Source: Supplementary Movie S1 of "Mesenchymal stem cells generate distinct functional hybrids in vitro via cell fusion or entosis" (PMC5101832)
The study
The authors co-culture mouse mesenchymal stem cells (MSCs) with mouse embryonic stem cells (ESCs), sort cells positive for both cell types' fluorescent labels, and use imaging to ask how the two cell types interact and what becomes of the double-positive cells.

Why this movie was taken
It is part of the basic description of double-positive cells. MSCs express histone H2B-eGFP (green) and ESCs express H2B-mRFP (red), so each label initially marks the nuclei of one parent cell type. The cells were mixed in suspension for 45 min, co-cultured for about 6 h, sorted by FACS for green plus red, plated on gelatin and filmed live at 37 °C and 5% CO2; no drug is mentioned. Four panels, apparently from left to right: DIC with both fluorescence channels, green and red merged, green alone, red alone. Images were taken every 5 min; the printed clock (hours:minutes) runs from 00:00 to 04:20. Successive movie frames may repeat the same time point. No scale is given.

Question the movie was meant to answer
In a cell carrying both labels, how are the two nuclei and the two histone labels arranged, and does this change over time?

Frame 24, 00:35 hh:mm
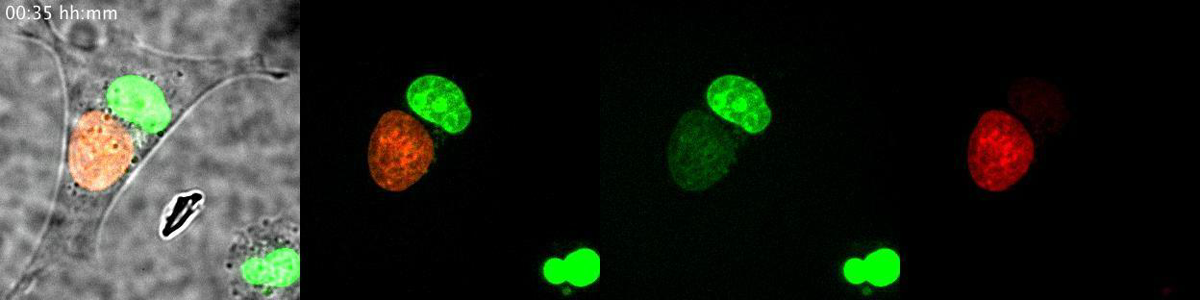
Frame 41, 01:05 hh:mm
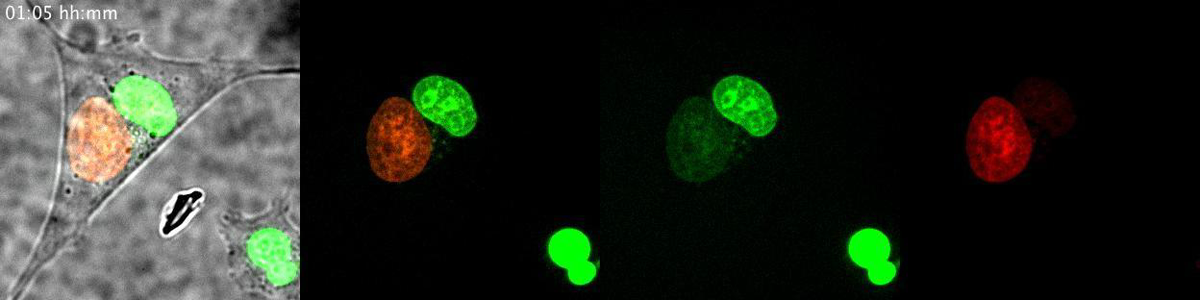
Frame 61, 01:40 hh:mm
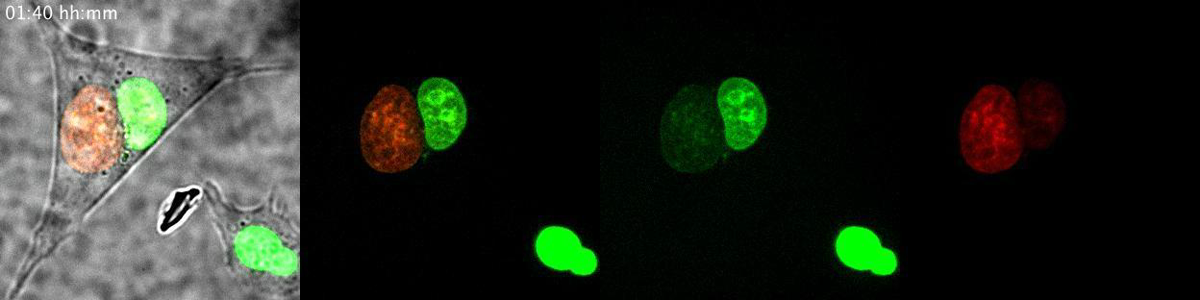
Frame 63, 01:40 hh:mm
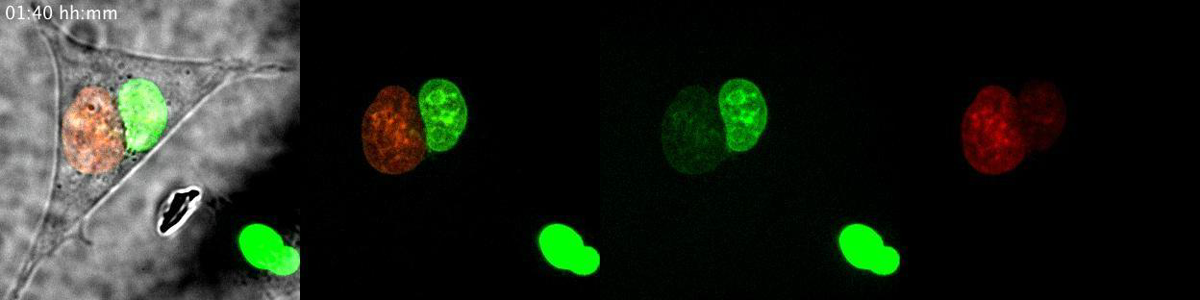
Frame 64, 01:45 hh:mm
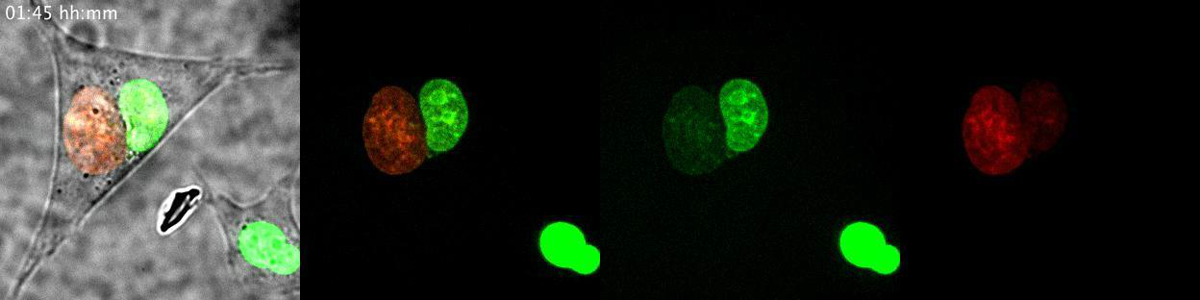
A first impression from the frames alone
ESC-derived H2B-mRFP builds up in the interphase MSC nucleus while the two nuclei stay separate. Seen: mRFP in the MSC nucleus rises from about 15% of the ESC level (00:35) to about 60% (02:25) and about 80% (04:20), using the estimates in my notes. The MSC nucleus itself more than doubles in mRFP while its eGFP falls by about a third, so focus or thickness cannot easily explain the rise. The ESC nucleus loses more than half its mRFP, more than appears in the MSC nucleus, so bleaching, flattening or turnover must contribute. Established: nucleosomal H2B exchanges slowly, but chromatin proteins are known to bind more dynamically in pluripotent cells. Inference: histone released from ESC chromatin, or newly made H2B-mRFP, is imported from the shared cytoplasm, so the second label would report time since fusion in a double-positive cell.

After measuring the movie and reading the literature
Stem-cell histone gathers in its fusion partner's nucleus
In one of the four fused cells measured, red-tagged histone from an embryonic stem cell about doubled in the still-separate nucleus of its mesenchymal partner within roughly two and a half hours; the paper already reports that such exchange happens but gives no time course in the parts read.

When an embryonic stem cell fuses with a mesenchymal stem cell, two nuclei share one cytoplasm, and proteins free there can reach either. What cannot be tested here comes first: nothing in these movies separates old from new histone, and the absolute build-up is seen in 1 of 4 fused cells measured.

In that cell, red H2B in the mesenchymal nucleus climbs from 23 to 50 grey levels between about 00:35 and 02:30, while the nucleus's own green H2B falls. Its red relative to the embryonic nucleus goes from 0.17 to 0.60, and to 0.75 by the end. A ratio in which focus and bleaching cancel rises fourfold. The bright green neighbour shows no red and the space beside the red nucleus is dark, so bleed-through and haze do not explain it. The first reader's observation holds.

Its meaning is narrower than proposed. Accumulation stops near 02:30; the later ratio change is the embryonic nucleus fading. While red rises in one nucleus, the embryonic nucleus loses red and green in step, its red/green ratio constant at 3.0. That gives no sign of selective release from embryonic chromatin, though a small release could hide. Import of a soluble or newly made pool is the favoured inference.

The other three heterokaryons speak against a general rule. All carry both labels in both nuclei, but none shows an absolute rise. S9 repeats the corrected rise while the cell dies, S10 changes little before mitosis, and S2 fluctuates. Green does not build up in the embryonic nucleus of S1, yet it does, relatively, in S2 and S10, so one-way transfer is not general. In entotic movie S3 two mesenchymal nuclei stay free of red for 14 hours, as expected if shared cytoplasm is needed. The label is not a usable clock of time since fusion.

The paper already states the result: the eGFP nucleus incorporates H2B-mRFP and vice versa, and this movie's legend says that the nuclei exchange the fusion proteins. Figures 2, 3 and Supplementary Figure S3 show or draw it. Only the time course is added. Histone traffic between nuclei sharing a cytoplasm is long known for linker histones.

One feature may deserve follow-up. In S1, early red does not follow the mesenchymal chromatin pattern and from about 75-100 min it does, even after averaging frames, while the embryonic nucleus matches throughout. The other three cells match from the start, and early red is dim in compressed video. A delay between import and assembly is therefore possible but unproven; raw images of freshly fused cells would decide.

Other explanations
- Release from ESC chromatin as main source: about 30%. For: H2A-H2B exchanges more readily than H3-H4, and H2B exchange is mapped in mouse ESCs (PMC10293259). Against: ESC red/green flat during the rise; it falls (to 2.48) only after about 155 min, when MSC red is already flat.
- Replication-coupled deposition in the MSC nucleus: about 15%, compatible with import. For: ESC fusion induces DNA synthesis in somatic nuclei (PMC3605571). No S-phase marker here.
- Bleaching or ESC fading only: explains the ratio change after 02:30 and most of S9; cannot explain the S1 doubling. Under 3% for S1.
- Focus, flattening, thickness: under 5% for S1 (green falls as red rises; cross-ratio). It does dominate S2 and S10.
- Bleed-through or haze: under 2%.
- Second label as a clock of time since fusion: not supported. S1 plateaus, S10 shows no steady trend for over two hours, S2 fluctuates.

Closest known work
- PMC5101832, the source (opened): nearest. Same cells, same movie, exchange stated. Left over: only the time course, and in one cell the change of texture.
- PMC6095493 (opened): H1-GFP/H1-RFP Aspergillus heterokaryons, non-reciprocal exchange; its introduction cites radiolabelled H1/H5 moving from human to avian nuclei in fused HeLa cells without new synthesis. Differs: linker histone, fungus, apparently mitosis-linked.
- PMC3605571 (opened): ESC fusion triggers DNA synthesis in somatic nuclei. Passages read do not measure histone transfer.
- PMC10293259 (opened): maps H2B exchange in mouse ESCs; no fusion.
- From memory, searched for without finding an open copy: FRAP of core histones and of ESC chromatin proteins. Leads only.

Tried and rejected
- First segmentation cut off the MSC nucleus; redone. A check failed on an import.
- Continuing accumulation after 02:30: rejected, MSC red flat.
- Bleed-through, haze, focus as cause in S1: rejected.
- Channel shift or green saturation as cause of the early texture mismatch: rejected. Changing compression blockiness: rejected.
- Bleaching rate from bystander ESC nuclei in S10 (66-70 early, 70-80 late, no fading): not transferred, since settings may differ and S1 has no red bystander.
- Mass balance: ESC loses 31e4, MSC gains 5.8e4; not conserved, and single-plane data cannot settle why.
- One-way transfer as a general rule: rejected; in S10 and S2 green in the ESC nucleus does rise relative to the MSC nucleus (S10 0.30 to 0.43 then 0.33; S2 0.27 to 0.59 then 0.47), though focus changes there.

